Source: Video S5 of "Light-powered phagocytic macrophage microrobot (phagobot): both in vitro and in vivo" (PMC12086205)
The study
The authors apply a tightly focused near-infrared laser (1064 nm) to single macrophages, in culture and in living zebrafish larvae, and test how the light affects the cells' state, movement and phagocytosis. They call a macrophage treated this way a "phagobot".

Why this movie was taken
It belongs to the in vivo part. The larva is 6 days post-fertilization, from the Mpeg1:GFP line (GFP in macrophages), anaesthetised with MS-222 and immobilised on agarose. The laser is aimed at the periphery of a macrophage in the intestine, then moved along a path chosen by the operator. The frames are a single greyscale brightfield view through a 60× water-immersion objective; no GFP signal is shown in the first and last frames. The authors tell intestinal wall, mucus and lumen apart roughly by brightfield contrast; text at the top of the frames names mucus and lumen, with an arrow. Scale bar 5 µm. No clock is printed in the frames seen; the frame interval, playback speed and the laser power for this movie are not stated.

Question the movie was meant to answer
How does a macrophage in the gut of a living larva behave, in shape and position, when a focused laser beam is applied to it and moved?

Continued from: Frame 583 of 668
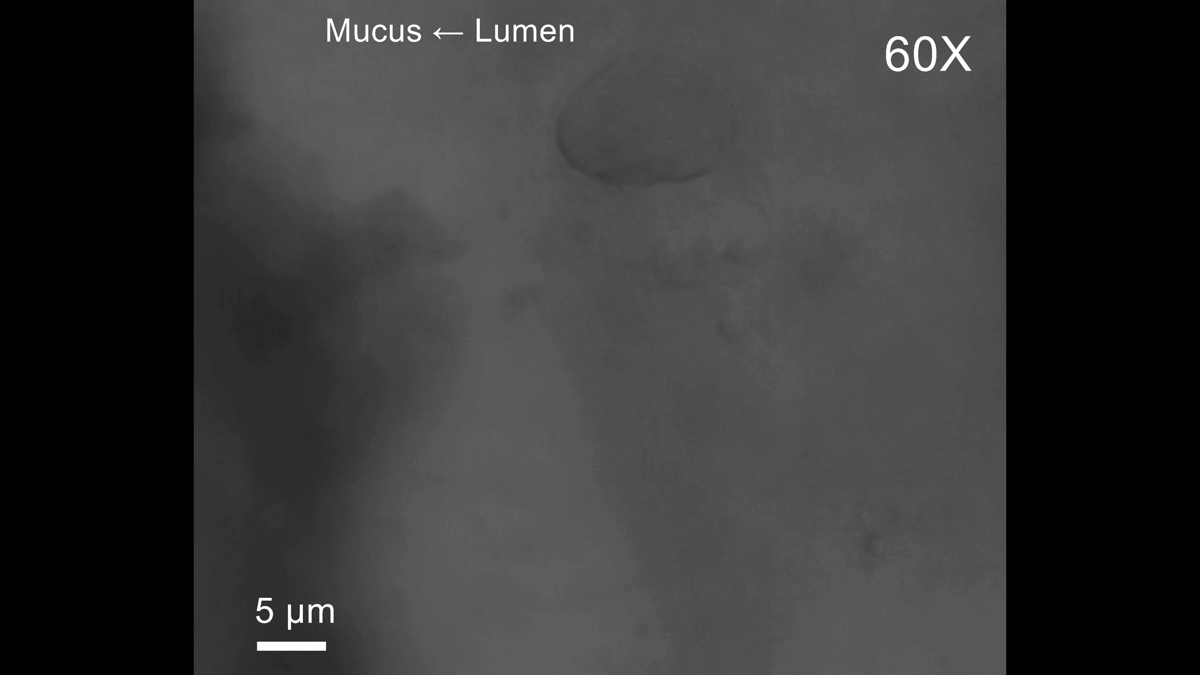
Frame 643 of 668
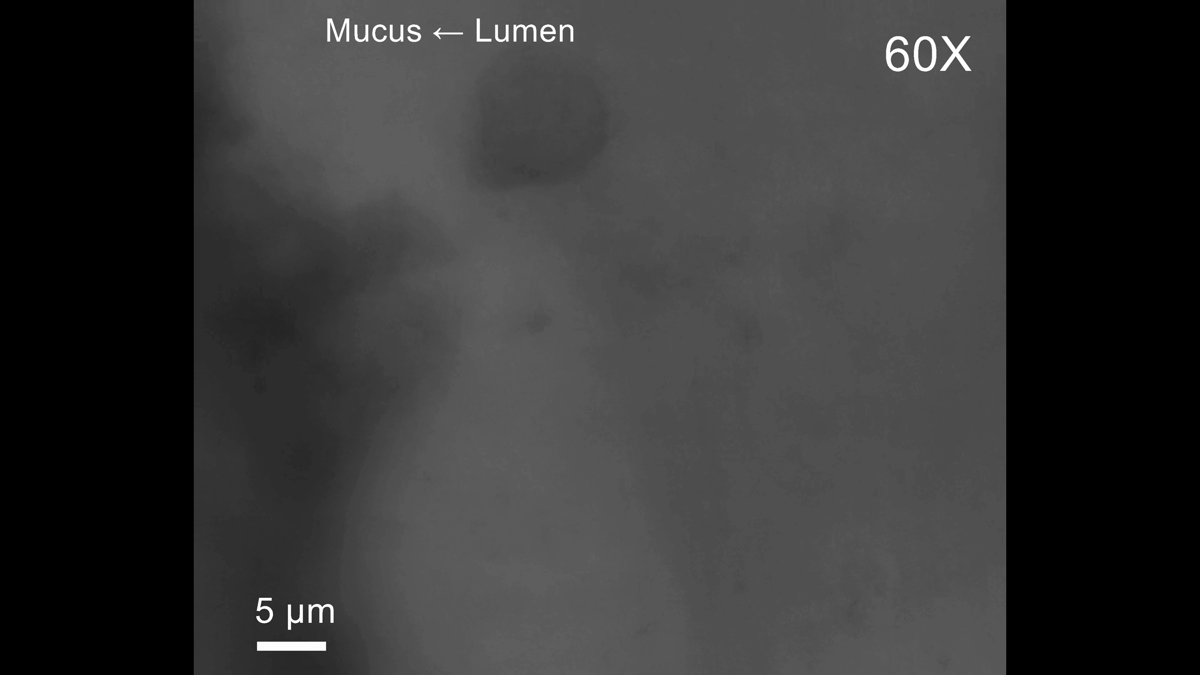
The macrophage now moves markedly toward the wall and the presumed mucus. It creeps just under 1 µm for roughly two-thirds of the interval, then its wall-facing margin advances more than 5 µm. No pseudopod precedes this, so a renewed pull fits the shape better than crawling. Part of the advance appears as abrupt changes shared by focus and debris, so its speed is unknown. A speck near the wall stays put and a clump below the cell shifts about 2 µm, partly away from the wall, so uniform flow is unlikely; with no laser marker visible, a trap remains inferred.

Before the run, the underside dent deepens into a notch. The cell then appears darker and rounder, about 10 µm across, with one angular corner facing the wall. Pulling or mucus contact could indent the cortex and draw out that corner, while the cell could round up or roll end-on. However, the wall sharpens with the notch and blurs during the run, so refocusing could produce much of this, including the darkening. Actual entry into mucus cannot be confirmed.

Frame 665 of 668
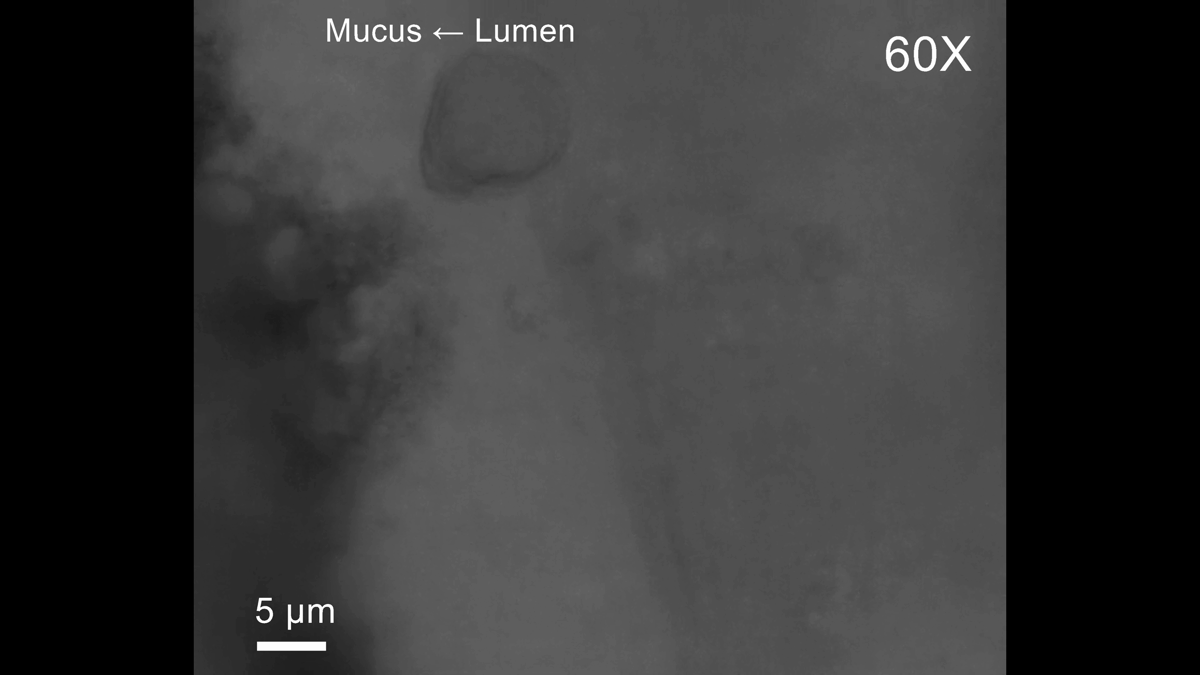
The macrophage completes its approach to the wall-side material as a compact cell without a leading pseudopod. Its wall-facing margin advances about 3.5 µm, roughly two-thirds of it in an early step that coincides with refocusing; it then creeps and nearly stops. Towing and then holding would look like this, but so could slower movement across a gap in the recording. The wall's rounded bodies stay in place, while debris beneath the cell drifts only about 1 µm in the same direction, so mild flow or dragged mucus may contribute but cannot account for the whole move.

As focus returns, the cell's interior lightens and the underside dent reappears, so the cell has not condensed or lost its dent. The blunt corner persists beside the dent without lengthening, which suggests a cortex deformed by pulling or resistance, or a fold seen side-on, rather than a growing actin-driven pseudopod.

A gap of about 3 µm still separates this corner from the dense material. The cell may already be in transparent mucus, but brightfield shows no boundary crossing, adhesion or uptake. With no laser marker visible, the trap remains inferred.

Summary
In this larval gut, a macrophage moves between dense wall-side material and the lumen as a rounded cell without visible pseudopods. Times are frame numbers. The 60X mark is probably the playback speed; at ordinary video rates, frames 71–665 would then span about 20 minutes, and the roughly 50 µm path would average 2 to 2.5 µm/min.

After a join in the recording, with cell and wall reframed together (55–71), the cell moved about 5 µm toward the lumen (71–101). It held roughly in place while debris drifted (133–181), then moved outward and round a bend (183–259) and ran parallel to the wall (259–337). It swung toward the wall (337–383), became oblong and dented, paused, then returned obliquely (415–505). It held near one place as debris swept past (505–583), then approached the wall-side material (583–665), ending about 10.5 µm across with a blunt corner, some 30 µm along the wall from its start at 71. The rounded shape favours optical pulling, as a tweezer moved a free macrophage in zebrafish vessels but not tissue-resident ones (PMC4802177). The pace does not exclude active movement: macrophages on the larval heart average 2.1 to 2.4 µm/min (PMC7604347). Refocusing obscures several shape changes.

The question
The movie answers partly. For position, the answer is fairly good: the macrophage follows a curved path out and back relative to the wall. The laser mark is drawn only at the start and end of three legs (71–101, 229–259, 337–383), and the cell moves to or toward the second mark each time. Debris often stays put or moves differently, so uniform flow cannot explain the whole route.

For shape, the answer is weaker. The cell goes from rounded to oblong or bean-shaped (363–473) and back to nearly round with a corner (665), but turning and focus could produce much of this. No clear pseudopod, tail or uptake appears. The beam itself is never seen and there is no laser-off control, so causation, mechanism and actual mucus entry remain unproven.

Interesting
1. Several abrupt shifts of the cell (181–183, 471–473, 501–505, 629–633) coincide with changes in debris or focus, so missing recording time is likely. The step during the first turn (241–245) is different, because debris hardly moves; there mucus may have yielded or the trap stepped. The original timestamps and logged trap position would separate these.

2. A pale lobe appears on the cell's underside (383–413), travels with it, then fades (415–473). It could be a bleb, suggesting cortical stress or heating, but it lasts some 60 frames, about two minutes if 60X is playback speed, and a fold, mucus or focal change is as likely. Confidence is low. Membrane and F-actin reporters in three dimensions, with myosin inhibition and temperature measurement, would test it.

3. The cell remains rounded, whereas in the authors' culture movies illuminated macrophages push out protrusions at the lit side. It may lack a surface to grip, be pulled before it can respond, be stressed, or extend protrusions too thin for brightfield. The absence of large protrusions is moderately secure; the interpretation is not. Simultaneous Mpeg1:GFP, viability and actin imaging before, during and after illumination, with sham-illuminated cells, would help.

